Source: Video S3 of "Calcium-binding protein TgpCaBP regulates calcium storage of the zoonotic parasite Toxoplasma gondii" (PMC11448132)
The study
The authors delete the gene for TgpCaBP, a protein with four EF-hand motifs, from the RH strain of the parasite Toxoplasma gondii. They compare three lines, parental, knockout and complemented, in tests of growth, movement, secretion and calcium handling.

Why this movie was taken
It is one of three time-lapse movies, one per line, of parasites given the calcium ionophore A23187, which raises calcium in the parasite cytosol. This one shows the complemented line (TgpCaBP-C): knockout parasites into which the TgpCaBP coding sequence was put back. For the gliding tests, freshly harvested parasites, outside host cells, were placed on glass coverslips in medium with 3 µM A23187 at 37 °C. The movie is a single greyscale transmitted-light view; no fluorescent marker is described. The methods say the videos were shot for 10 min, but whether this file covers all of that is unsure. No clock or scale bar is seen in the first and last frames, and the frame interval is not given.

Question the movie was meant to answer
How, if at all, do parasites of the complemented line move when treated with A23187?

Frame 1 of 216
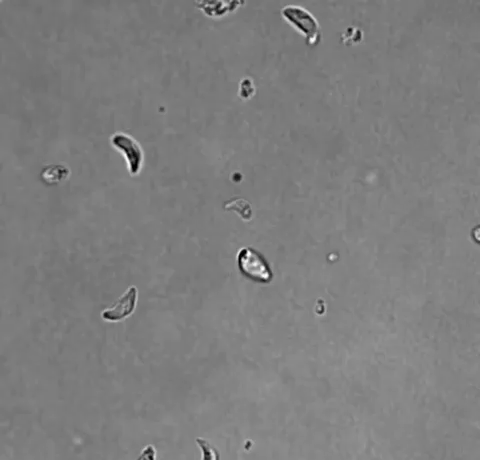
These are extracellular Toxoplasma tachyzoites resting on glass, each a polarised cell whose crescent shape is held by a pellicle of membranes and an underlying cage of subpellicular microtubules. From other work, a rise in cytosolic calcium activates calcium-dependent kinases such as CDPK1. The micronemes then release adhesins, including MIC2, at the apical tip, and actin filaments driven by myosin A beneath the plasma membrane carry those adhesins rearward. If the adhesins grip the glass, the parasite slides forward, in circles or corkscrew-like helical runs, or it twirls upright on its posterior end. A23187 forces the calcium rise directly, so the movie asks whether knockout parasites given back TgpCaBP can turn that signal into movement.

At this moment several parasites have the intact, curved form expected of cells able to glide, and they lie well separated, free of host cells. Others differ: one is plump, oval and refractile, either swollen or seen at another tilt, and a small, pale crescent has so little contrast that it is probably a damaged cell or an emptied ghost. The granular clumps are probably host-cell debris from the harvest. A single frame cannot show who is moving, or how long the ionophore has been acting.

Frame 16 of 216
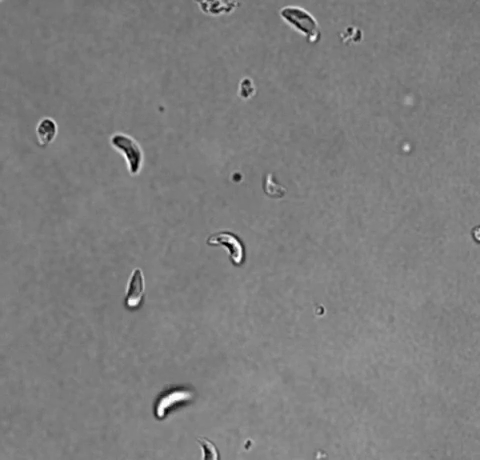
Some complemented parasites are now moving, while others stay put, and the loose ones all gain ground toward the top parasite's side. The plump parasite at the centre rolls into a slender crescent and shifts about half a body length, so its oval form was tilt rather than swelling. Its crescent neighbour raises one end off the glass and swings around with less than half a body length of net travel, which suggests that the other end is still attached. Another parasite enters from the bottom edge, and its curvature flips to the opposite side as it advances, as expected of a roll about its long axis in helical gliding. Its defocused brightness leaves loose tumbling possible.

The dark crescent nearby and the parasite at the top stay fixed, arguing against stage drift. The pale crescent and granular oval also wander and turn while gaining ground the same way. Floating particles move too, so all of these may simply be drifting in the medium. Nothing here shows whether actin-myosin A is engaged, and without an untreated comparison A23187 cannot be named as the trigger.

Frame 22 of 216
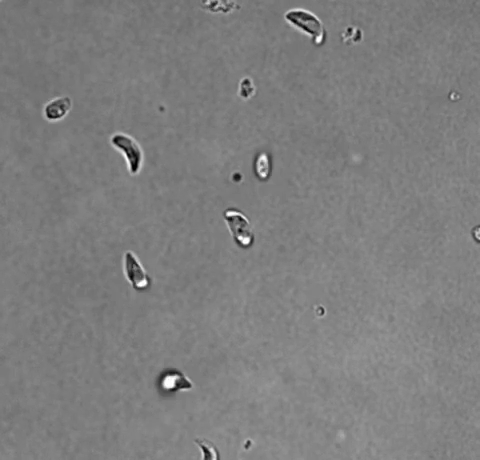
Much of the movement now looks more like loose, floating cells than productive gliding. The centre parasite, its crescent neighbour and the parasite that entered from the edge all shift by a third to nearly half a body length in nearly the same direction. The pale crescent and the granular oval shift similarly, although they may not be live parasites. A gentle flow near the glass would explain this shared heading better than separate actin-myosin A motors.

The cells also reorient: the centre parasite broadens as it rolls, and the edge-entering one stands upright, probably almost end-on. Twirling or helical turning remains possible, but tumbling fits too. The neighbour swings its tip back and forth while its base travels, so it is not firmly anchored there as I suggested. The dark crescent holds fast, probably adhered, and the top parasite only rocks.

Even floating particles halt between jumps: each view is held for three frames, so the pauses between steps are not biological.

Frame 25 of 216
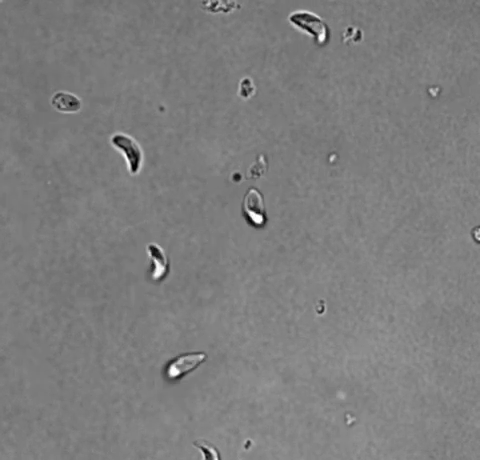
Most loose parasites are still being carried and turned rather than clearly gliding. The centre parasite and its crescent neighbour each shift by roughly half a body length or more, largely broadside to their long axes. Gliding driven by rearward adhesin transport should instead move a cell along its axis, apical end first, although the single jump hides the path between positions. The granular oval again follows the same general heading.

The lower parasite, previously nearly upright, now lies flatter and shows its tapered outline. Its bright, blunt end travels less than its tip, so it probably pivoted near that end. This could be a failed or partial twirl on a posterior attachment, or a passive tumble.

My gentle-flow explanation needs loosening: small particles across the field appear to move the opposite way, if I have matched them correctly, so one uniform current is too simple. Uneven flow at different heights could still fit. The dark crescent stays put, probably adhered but not gliding, and the top parasite shifts only slightly.

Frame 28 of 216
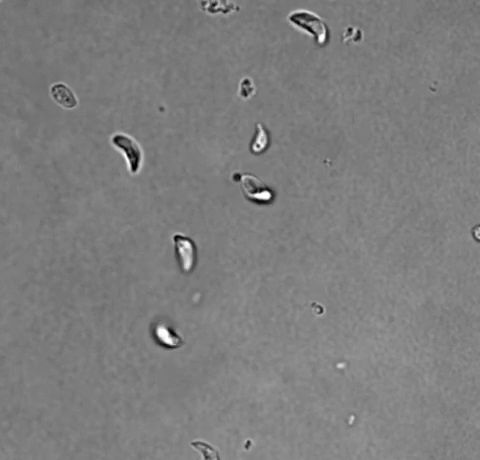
The loose parasites diverge sideways but all still gain ground toward the top parasite's side, as cells that wobble individually in a common drift would. The crescent neighbour shifts just over half a body length and the lower parasite about seven tenths, roughly at right angles to each other and again largely broadside. The centre parasite advances about a third of a length roughly along its former axis, narrower end leading, while turning sharply. It is the best fit so far to a short glide, though one jump cannot exclude passive turning. Most small particles only jiggle, so they do not repeat the opposing drift I suspected.

The lower parasite's blunt end moves at least as far as its tip, so any posterior attachment there was brief or absent. If I have matched it correctly, the pale crescent is now a well-defined teardrop; tilt or focus probably explained its low contrast, and I was too quick to suspect a ghost. The dark crescent and top parasite remain in place, probably adhered without productive traction.

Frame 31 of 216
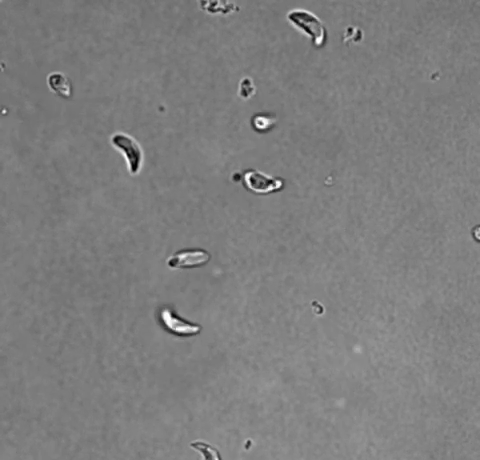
The complemented parasites are still mostly reorienting, with no clear sustained glide. The parasite beside the small fixed particle keeps its broad end nearby while its bright end swings, so a loose posterior hold is possible, though which end is posterior is uncertain. The next parasite below makes nearly a quarter turn while its middle barely travels. Gliding should carry a cell forward as it turns, so a tumble or unproductive turn fits better.

The lowest parasite flattens into a full crescent and shifts obliquely to its long axis, while the teardrop tips toward end-on. Both move toward the top parasite's side, as does the granular oval. Several blurred specks probably share that direction, though at least one particle goes the other way, which fits uneven drift. One abrupt jump hides the paths, so active flexing or brief helical turning remains possible. The dark crescent stays fixed, showing that attachment alone is not producing travel.

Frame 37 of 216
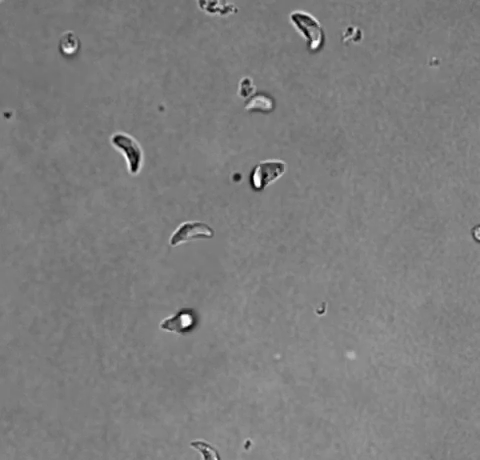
The loose complemented parasites keep rolling and tipping without a sustained glide, and the case for passive carriage of some of them grows. The parasite in the middle of the group rolls from a plump oval to a thin crescent while travelling more than half a body length broadside. Helical gliding also rolls the cell, but should carry it along its axis, so drift with tumbling fits better. The teardrop opens into a crescent and, like the granular oval, moves in the same general direction.

The lowest parasite instead turns from lying flat to partly upright with little net displacement. It may be held briefly at one end, as at the start of a twirl, but repeated spinning is not visible. The parasite beside the fixed particle tips its narrow end while its broad end slips away, so the posterior hold I suggested would have to be loose. The dark crescent and the parasite at the bottom edge stay put, and the top one only rocks, which rules out stage drift.

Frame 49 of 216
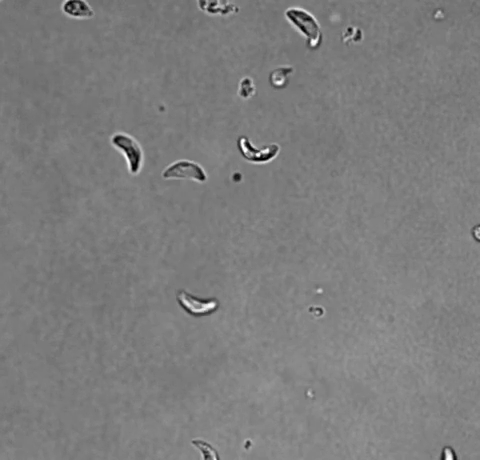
Most loose parasites are still being carried and turned rather than driven along their own axes. The parasite in the middle of the group travels more than a body length in successive steps, its convex flank leading and its ends tilting one way, then back. Gliding should take an end forward, so broadside drift fits better. The parasite beside the fixed particle, the teardrop and the granular oval also shift toward the top parasite's side, which supports shared carriage. Their movements then diverge, and a small curled particle turns almost in place, so flow is uneven or that particle is tethered.

The lowest parasite flattens, fades, then swings roughly a quarter turn with modest travel. My suggested start of a twirl looks weaker, because it does not stay upright or spin repeatedly. The parasite by the particle keeps its broad end nearby before rolling into a thin crescent and moving clear, so any hold there was brief. The dark crescent remains fixed, probably adhered without productive traction.

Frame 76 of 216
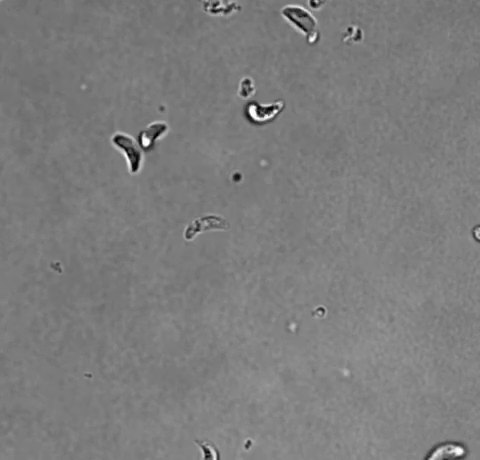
The loose complemented parasites are still mostly being carried and turned, and contact with a fixed neighbour neither captures them nor dislodges it. The middle parasite shifts roughly lengthwise toward the dark crescent, overlaps its lower tip, then slides up beside it with one end tilted out of focus. That lengthwise stretch could be a brief glide, but the abrupt turn and retilting make it weak evidence. The dark crescent does not move, so it is probably firmly adhered; the passing cell may have been slightly above it.

The lowest parasite gives clearer evidence of carriage. It travels about one and a half body lengths toward the group on much the same heading, whether end-on to its path, oblique or broadside, while its curvature flips. Motor-driven travel should follow the cell's axis. The parasite by the particle and the teardrop share that general heading by wandering routes; the teardrop tips end-on, passes the adhered top parasite and reaches the field edge, and the drifting granular oval also leaves the field. Slow, uneven flow fits best, though weak intermittent traction remains possible.

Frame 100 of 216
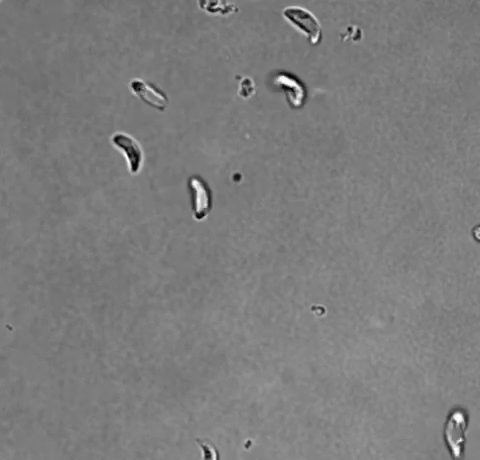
The complemented parasites still roll, tip and drift without settling into a glide, even though A23187 should be driving microneme secretion. The middle parasite overlaps the dark crescent once more, separates, then shifts about a body length past it. During this it swings through roughly a quarter turn or more and its curve opens the other way, moving largely broadside. Both it and the lowest parasite again shift toward the top parasite's side, the latter seesawing by less than a body length, so carriage with tumbling still fits best.

The upper parasite comes closest to active motion: beside a granular clump it tips up, swings around and departs. This might be a brief posterior hold or partial twirl, but it completes no repeated spins. The clump has been fixed here since the movie began and does not stir as the cell turns against it. The parasite at the lower corner moves obliquely to its axis. The dark crescent stays fixed, so adhesion alone still gives no travel.

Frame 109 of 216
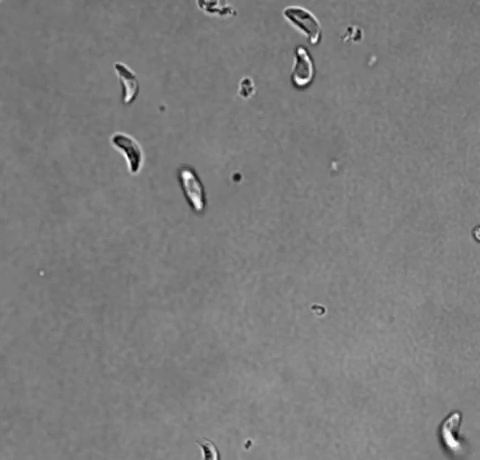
The loose complemented parasites mostly roll and pivot in this interval, with at most about half a body length of net travel and still no glide. The upper parasite shifts toward the top parasite, then keeps its broad end roughly in place while its narrow end swings aside and back. This could be a weak hold at one end, presumably the posterior, but without repeated turns it is not a twirl. Their near contact leaves the top parasite unmoved.

The parasite above the dark crescent goes from a slim rod to a flat pale crescent to a narrow one while shifting partly broadside, as expected if it rolls about its long axis without traction. The lowest parasite rocks its lower end out and back, and the one at the lower corner rolls with almost no net displacement. Flow alone explains such turning in place poorly; thermal tumbling near the glass, or feeble motor activity, probably contributes. The three parasites of the group nevertheless all edge toward the top parasite's side, so the slow shared drift has not stopped. The dark crescent remains fixed.

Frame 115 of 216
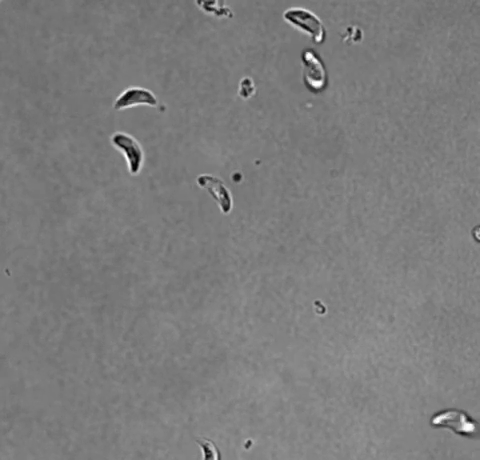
The loose complemented parasites reorient sharply but gain little ground, so the ionophore-treated cells still show no sustained glide. The parasite above the dark crescent first tips, one end out of focus, then settles as a flat crescent turned about a quarter turn, shifting less than half a body length. The lowest parasite swings nearly crosswise, then returns close to its original slant as it rolls into a slender crescent, displaced about half a length, mostly broadside. Its two ends look alike, so it could instead have kept turning one way, but its centre moves, giving little support for a twirl on a fixed posterior end.

The parasites at the lower corner and below the top cell also reorient with little travel. The small curled particle turns almost in place too, but it is well under half a parasite's length and may be tethered, so it is only a weak guide to how fast a free tachyzoite tumbles passively. Thermal tumbling with slight drift still fits well, though feeble motor activity remains possible. The dark crescent stays fixed.

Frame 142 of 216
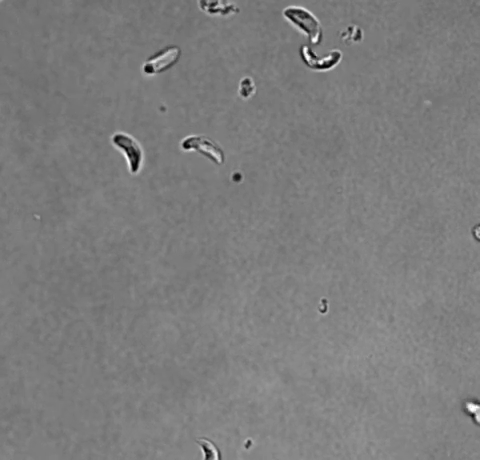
Complemented parasites can stay next to a neighbour while still turning freely, but again none makes a sustained glide. The parasite below the top cell tips steeply, comes up against that cell's lower end, and stays there as its bright end swings aside and its body settles crosswise. It ends as an upturned crescent with one end near the top cell's tip. My claim that contact does not capture cells now looks too broad: secreted adhesins could provide a weak hold, though chance proximity or overlap at different heights also fits. The top cell barely moves.

The parasite above the dark crescent flips its curvature and shifts about a body length away, largely broadside until it ends as a slanted rod. The parasite by the fixed dark particle brushes past it obliquely, travelling about a body length early on, then rocks with little progress. Tumbling with intermittent drift still fits best, though weak motor-driven pulls are possible. The lower-corner parasite turns upright and slips partly out of view; the dark crescent remains fixed.

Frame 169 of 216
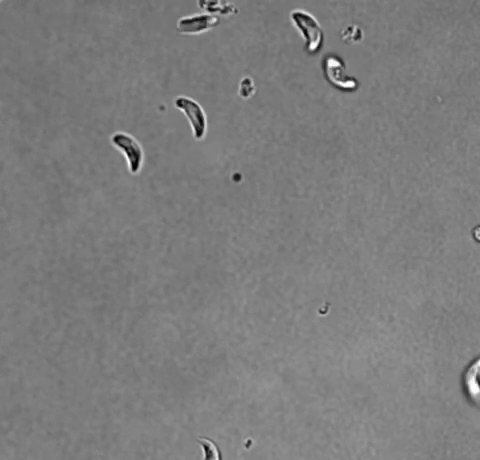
Complemented parasites stay in contact for a while, but the contact breaks and no sustained glide follows. The parasite below the top cell swings its far end, tips almost upright and lies flatter again, while one end stays near the top cell's lower tip through most of the interval. A gap then opens between them. As the lower cell works away, the top cell swings by roughly 20 degrees, shifts about a sixth of a body length in the same direction and remains displaced, while the dark crescent does not move. A brief adhesive tether, perhaps through secreted adhesins, could do this. The top cell made a similar swing around frame 37 with no neighbour touching it, however, so rocking of a loosely held cell explains it as well.

The upper-left parasite travels a little over one body length to the granular clump, but it rolls and reorients as it goes. The middle parasite flips between arched and straight profiles, turns steep at the end and drifts about six tenths of a body length, mainly toward the top parasite's side. Tumbling with drift still explains both better than steady actin-myosin traction.

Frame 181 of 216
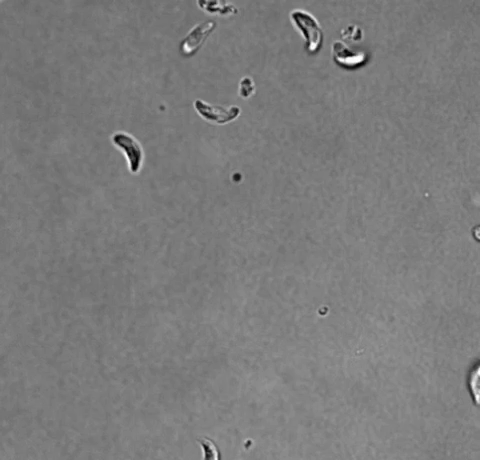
The loose complemented parasites keep turning faster than they travel, and the middle cell's turning conflicts with a circular glide. After its curve reopens toward the other side, this parasite rotates from a steep slant to nearly crosswise and shifts about half a body length, ending near the granular particle. The final step is partly lengthwise, but a crescent gliding along its arc with that end leading should turn the opposite way. Brief weak traction is possible; tumbling with drift fits better.

The upper-left parasite swings its free end down and back while its other end stays loosely near the clump. Weak sticking could explain this partial pivot, but it completes no twirl. The parasite below the top cell tips steeply, then settles flatter against the fixed granular particle beside that cell. The top cell does not follow, as expected if any tether has broken, though this does not prove there was one. The dark crescent remains fixed, still without productive traction.

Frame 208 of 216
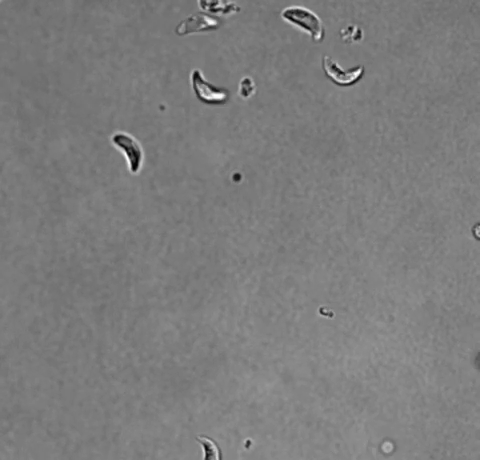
The complemented parasites still wander and reorient without a sustained glide, and contacts they make do not last. The upper-left parasite leaves the clump, travels about two-thirds of a body length away while swinging crosswise, then comes back beside it. This out-and-back path does not suit steady actin-myosin transport, which drives a tachyzoite apical end first, although back-and-forth patch gliding is known under some conditions (PMC11631758). The parasite against the granular particle also moves clear, drifts one way and then the other, while the particle stays put.

The middle parasite seesaws, then shifts about half a body length partly lengthwise as it turns steep, and stops. That could be a brief pull. However, the top cell pivots by about 40 degrees and shifts slightly in the same step, and the upper-left parasite moves in a direction similar to the middle one, so shared drift may have contributed.

No neighbour touches the top cell as it moves, so it can swing without any tether. It is loosely held, unlike the dark crescent, which remains fixed.

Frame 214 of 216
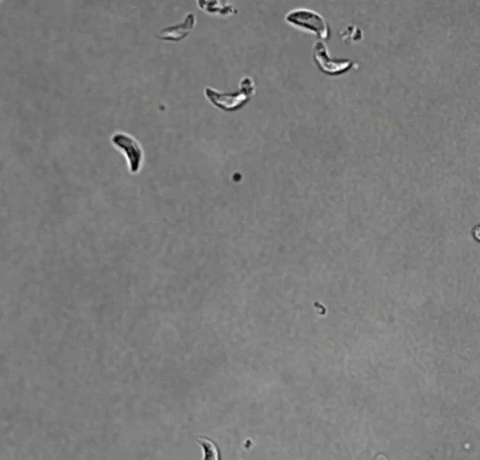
The complemented parasites are still making contacts and turning in place, and with the movie nearly over none has sustained a glide. The middle parasite advances about half a body length, partly along its axis with its bright end leading, until that end touches and then overlaps the granular particle. A short motor-driven pull or weak sticking could explain this, but it also swings flatter and the unmoved particle may simply lie in its path.

The parasite below the top cell shifts by less than half a body length until its upper end meets that cell's tip. The top cell tilts slightly but is not pulled along, so an adhesive tether remains unproven. The upper-left parasite swings steep, then back to an oblique slant, ending farther from the clump. The small curled particle also turns and drifts, so tumbling still explains much of this. The dark crescent stays fixed. Whether this differs from parental or knockout cells cannot be judged from this movie alone.

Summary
Toxoplasma tachyzoites glide when raised cytosolic calcium triggers microneme secretion and actin-myosin A pulls the secreted adhesins rearward against a surface. That chain is known from other work; only its output, cell movement, could be seen here. Times are frame numbers because the interval is unknown; each view is held for three frames, giving 72 distinct views.

The same three loose parasites can be followed through most of the movie. They roll, tip and reorient at nearly every step, yet all advance toward the top cell's side at nearly the same mean rate. The one that entered from the bottom edge ends almost seven body lengths away. This shared advance is fastest before frame 49 and roughly a third as fast after 103. By 76 one had slid beside the fixed dark crescent; from about 118 another lingered against the top cell, and that contact opened by 169. Between 181 and 208 cells wandered out and back, and at 214 two touched a neighbour or particle. The dark crescent never moved. Slow, fading drift with tumbling explains most of this; weak, intermittent motor activity remains possible.

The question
Partly answered. In A23187, loose complemented parasites roll, flip their curvature, pivot and travel several body lengths, in steps averaging about a fifth of a length. I saw no sustained circular or helical glide and no repeated twirling. Over the movie their steps were no larger along the body axis than across it, whereas circular gliding leads with the apical end (PMC11631758). The best candidates for active movement are short: a lengthwise shift near frame 28, another between 52 and 64, a partial pivot near 82–91 and a half-length advance at 211–214.

In the companion movies, all three parental parasites in view also roll and turn, and two wander four to five body lengths, with no sustained glide evident. Most knockout parasites stay attached, while one loose cell turns and rocks within about a body length. The complemented field thus looks more like the parental one, and the authors' caption reads it as enhanced mobility. One small field per line, with different numbers of attached cells and no untreated control here, cannot show that the motor, A23187 or TgpCaBP caused the difference.

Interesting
1. The dark crescent stays attached without gliding, even when a neighbour slides against it. Adhesion may be uncoupled from the motor, or the cell may be dead. I am sure it is fixed, unsure why. A viability dye, a calcium reporter and staining for SAG1 trails would help.

2. Parasites sometimes linger end to end with a neighbour (around 118–166, again at 214). Secreted adhesins could form weak tethers, but the top cell also swings with no neighbour touching (around 37, and between 193 and 196), so confidence is low. Compare contact times with and without ionophore, in MIC2-depleted and in fixed parasites.

3. Loose parasites share a mean heading that fades with time, yet turn individually. This suggests settling flow plus thermal tumbling, with moderate confidence. If the file spans 10 min, a rough estimate of thermal turning is about 30 degrees per view, comparable with the typical 20–25 degrees seen. A feeble active component could be hidden. Track beads and heat-killed parasites alongside, with and without cytochalasin D, at faster frame rates, and mark the apical end.

